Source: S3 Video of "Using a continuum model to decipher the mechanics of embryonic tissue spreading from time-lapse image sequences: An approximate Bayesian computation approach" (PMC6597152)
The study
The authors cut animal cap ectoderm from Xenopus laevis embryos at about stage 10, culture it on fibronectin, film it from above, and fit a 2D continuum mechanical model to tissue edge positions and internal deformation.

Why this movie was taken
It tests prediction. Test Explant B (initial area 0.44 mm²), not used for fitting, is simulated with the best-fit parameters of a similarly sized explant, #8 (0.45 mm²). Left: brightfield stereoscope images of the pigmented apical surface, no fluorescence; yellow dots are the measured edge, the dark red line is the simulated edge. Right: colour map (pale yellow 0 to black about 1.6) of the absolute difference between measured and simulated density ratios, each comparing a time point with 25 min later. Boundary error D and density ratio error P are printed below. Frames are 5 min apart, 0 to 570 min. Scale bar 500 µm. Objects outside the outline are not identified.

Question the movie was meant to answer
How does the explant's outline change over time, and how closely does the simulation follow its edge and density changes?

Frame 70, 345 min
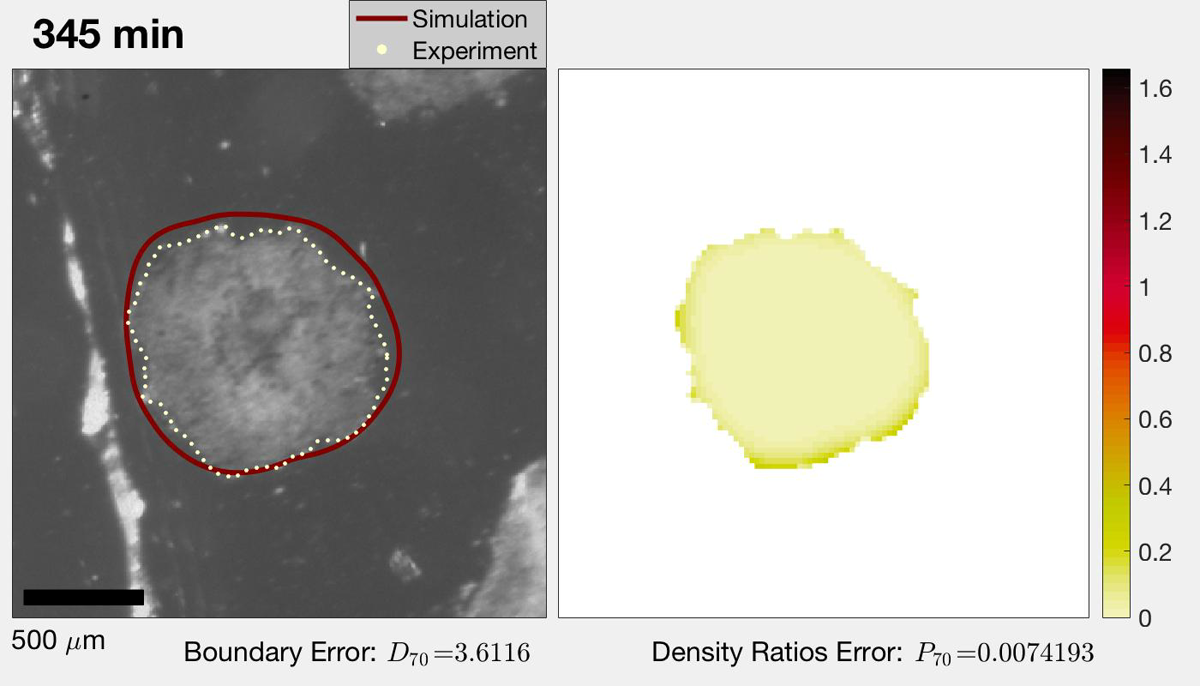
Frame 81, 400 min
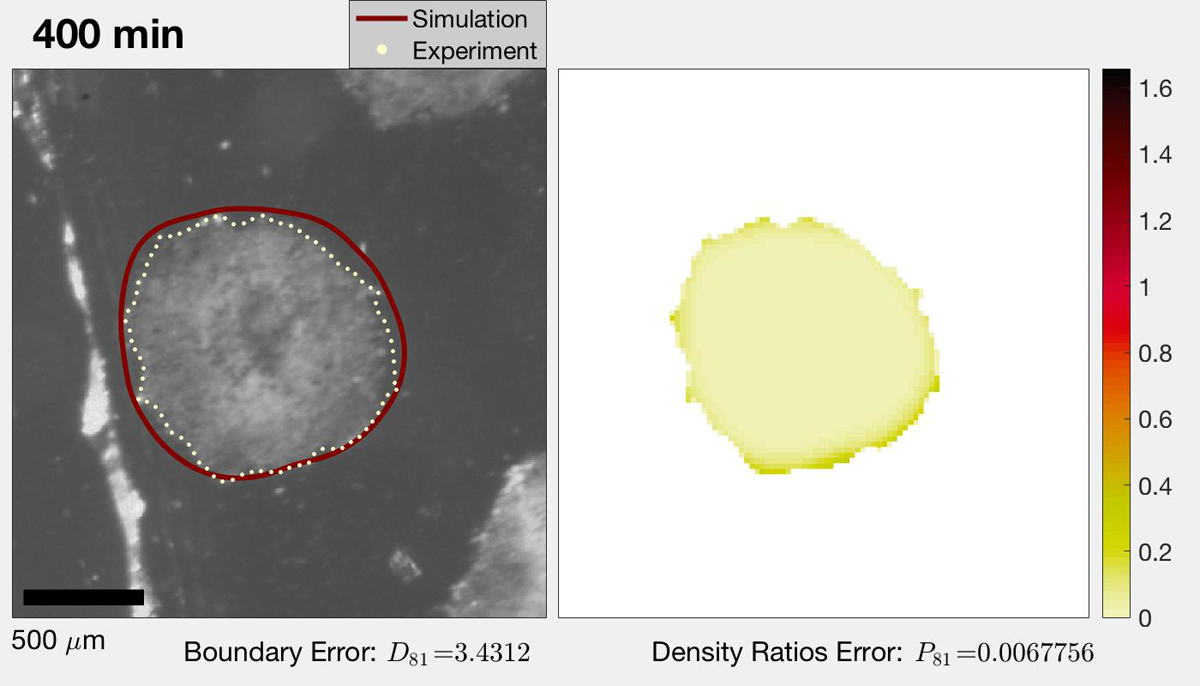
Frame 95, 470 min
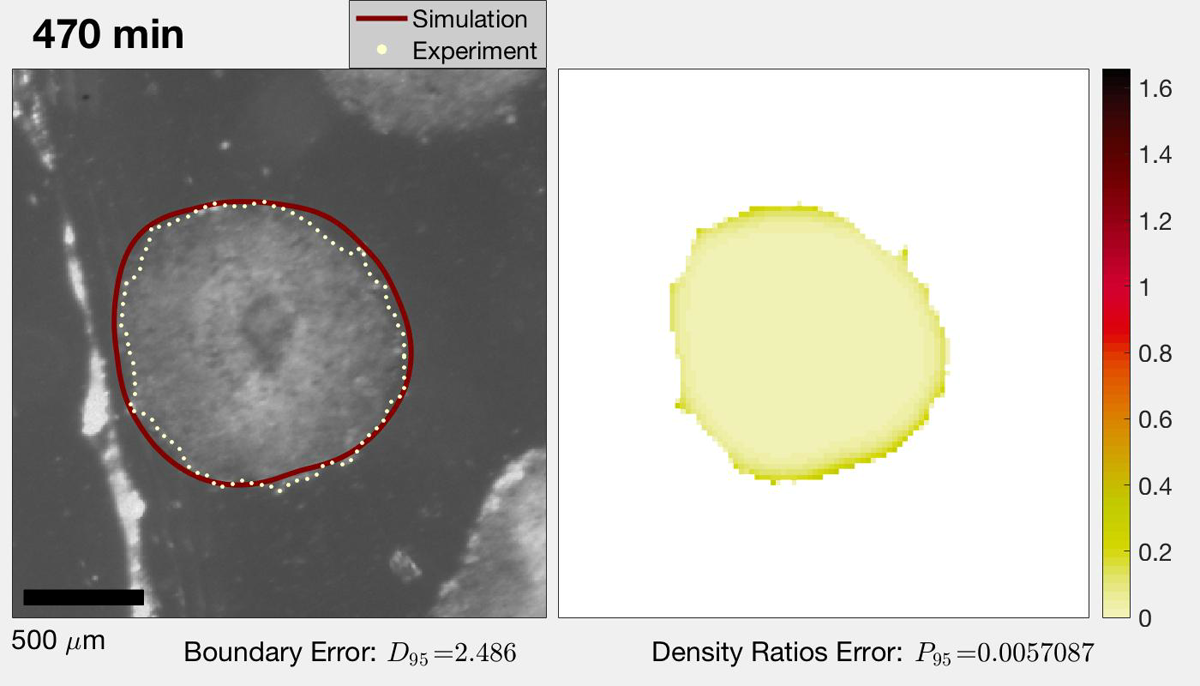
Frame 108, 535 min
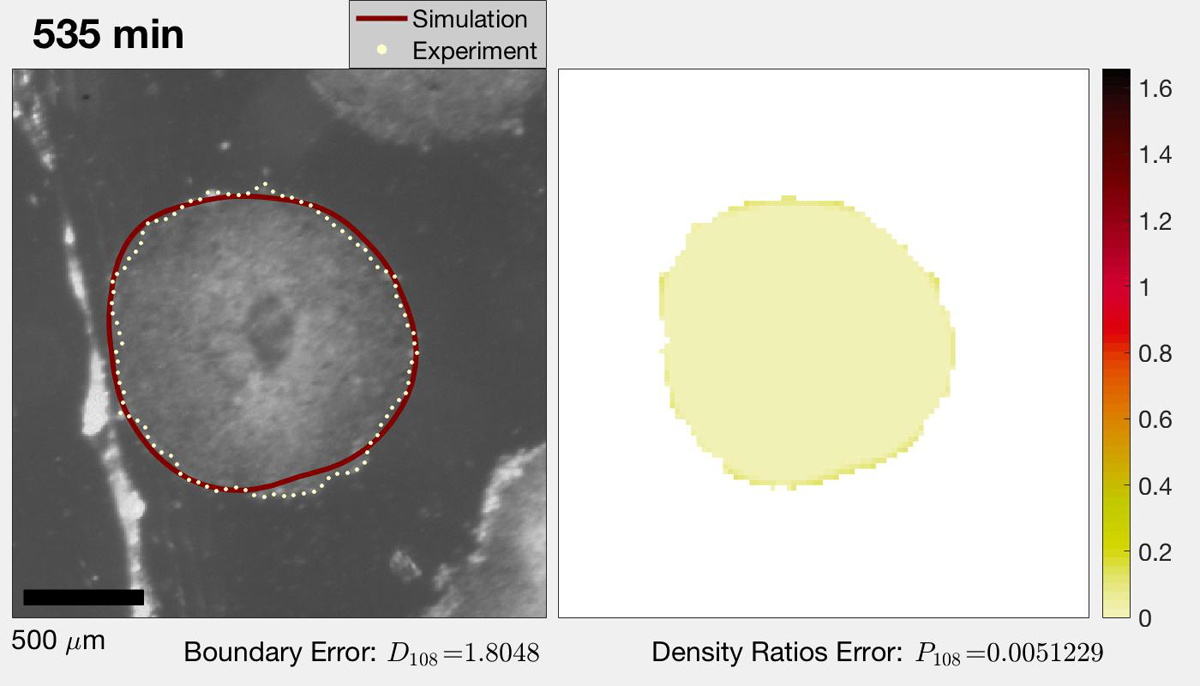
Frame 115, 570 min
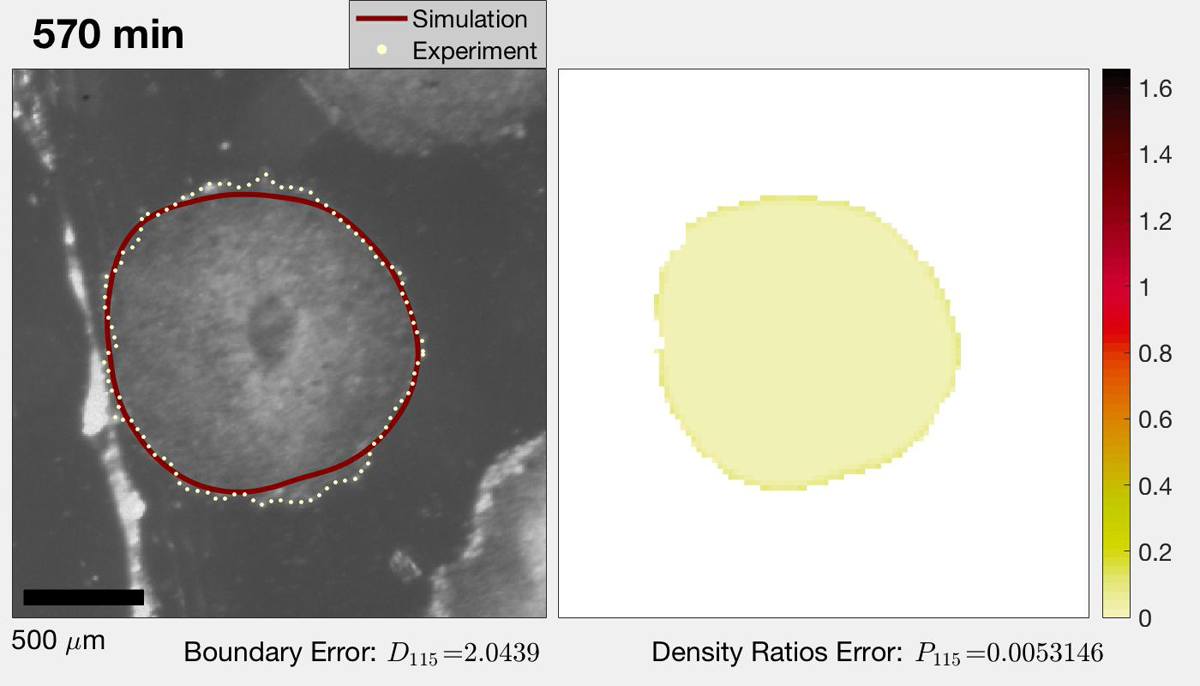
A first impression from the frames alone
A central ectoderm patch sharpens into a dark ring, fills in, and does not widen while the sheet around it expands. Seen: a diffuse dark area is present in the centre from the start. From about 375 min it sharpens into a ring with a paler core and a tapered tail. By 570 min it is a filled oval about 0.2-0.3 mm across that has not widened although the explant keeps growing. A persistent pale zone lies directly beside it, and such a dark/light pair is what oblique light on a pit or mound would produce. Established: animal cap ectoderm can accumulate apical pigment when cells constrict apically. Inference: either a central group of cells constricts or resists stretch, or the patch is relief, such as a thick reserve of deep cells not yet spread or a region lifted off the fibronectin. Any of these would make the sheet mechanically non-uniform, unlike a single-parameter continuum.

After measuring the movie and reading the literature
Dark central spot stops stretching late
In a spreading piece of frog embryo skin, a dark central spot sharpened and kept its size, and the tissue inside it stretched along with the rest until about 470 minutes, then almost stopped while the sheet around it went on growing.

What cannot be tested here comes first: the cause. The movie looks straight down, with no side view, no membrane or myosin label and one light setting. One direct check, matching the patch's pattern at different magnifications, was too flat to decide and leaned slightly against a complete stop.

What is seen: in one explant, B, a diffuse dark centre acquires a paler core by about 295-355 min and a crisp edge by about 475 min; the core then darkens. The outline stays at about 2,200-2,300 px from 375 to 570 min (ratio 1.06; 0.93 by a second version) while the explant grows 1.56-fold. The first reader's observation holds, with a slightly earlier start.

The tissue inside behaves differently from the outline. Fine pigment texture shows the patch stretching like equal discs elsewhere in five of five epochs up to frame 95. In frames 95-115 it stretches only 1.02-fold against 1.26-1.28, and 0 of 24 other discs is lower. In 50-min windows the change falls near 470 min. Synthetic tests recover a non-stretching island as 1.01-1.07, and a fixed dark patch over stretching tissue as 1.18-1.26, so fixed shading alone does not explain the stop. Between 375 and 470 min tissue stretched while the outline hardly did, and 13-34% of the earlier patch maps outside the final outline. The patch is thus not simply a fixed group of dark cells.

Other explants limit the claim. Late central slowing recurs in A and C; #8 is slow in every epoch tested; D and S1 do not slow. None has the ring that fills in. S1 has a dark spot that shrinks, but its centre keeps stretching. So dark spots and slow centres do not predict each other.

I favour late uneven thinning, with the oval marking a difference in thickness, deep cells or relief under grazing light (Methods); this is inference. Constriction remains possible: stretch falls while the core darkens, but the patch as a whole does not darken, and the ring appeared while the tissue still stretched. A pigment-rich pole that always stretched less is disfavoured by the early epochs.

The paper prints the oval in Fig 4B and does not mention it in the passages I read. It assumes uniform thickness and lists heterogeneity as future work. Regional expansion tied to thinning is known in this tissue (PMC4865533); what remains new is the timing in one explant. Confocal side views before and after 470 min would decide.

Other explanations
1. Apical constriction concentrating pigment (about 15%). For: core darkens while local stretch falls to 1.0, and hyperpigmentation accompanies ectopic apical constriction in this tissue (PMC3839891); a small inner zone reads 0.82-0.97 from frame 96. Against: mean patch grey does not deepen, and the ring formed while the tissue was still stretching.
2. Passive pigment-rich pole that always stretches less (about 10%). Against: patch stretch matches other discs in 5 of 5 epochs before frame 95. For: the centre is darker from frame 1.
3. Lifted pocket or fluid-filled relief (about 10%). For: sharp oval under grazing light. Against: no direct sign; untestable from above.
4. Fibronectin defect below the centre (about 5%). Against: the patch spread normally for 470 min. The paper assumes homogeneous coating.
5. Tracking artefact (about 10%). For: the flat scale match; a fixed dark patch can bias coarse flow. Against: fixed-patch controls with the fine tracker read 1.18-1.26, observed 1.01-1.02.

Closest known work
PMC6597152 (source; opened): same explants, prints the oval; no central ring or late slowing in the passages read.
Nearest in biology, PMC4865533 (opened, passages): Xenopus epiboly; dorsal regions expand more than ventral, and tissue with less radial intercalation is thicker and expands less. Same: regional expansion tied to thinning. New here: one explant in which a central patch keeps pace and then nearly stops, with a ring that fills in.
PMC3839891 (opened, passages): hyperpigmented ectoderm with apical constriction, induced by Lulu; no spreading sheet.
PMC6994656 (not opened, abstract only): epithelium regenerating on deep-cell aggregates; different setting.

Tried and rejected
My earlier reading of a steady 375-570 min lag: rejected, because splitting into epochs puts nearly all of it after about 470 min. Broad-band flow as a measure: biased by fixed shading. Direct scale matching: flat, undecided and slightly against the stop. Sector brightness as a test of light direction: inconclusive. Frame 54-55 step: brightness only. One multi-explant run returned nothing and was repeated. Seven literature searches found no paper on a central patch in spreading animal caps; they cover titles and abstracts in open PMC only.

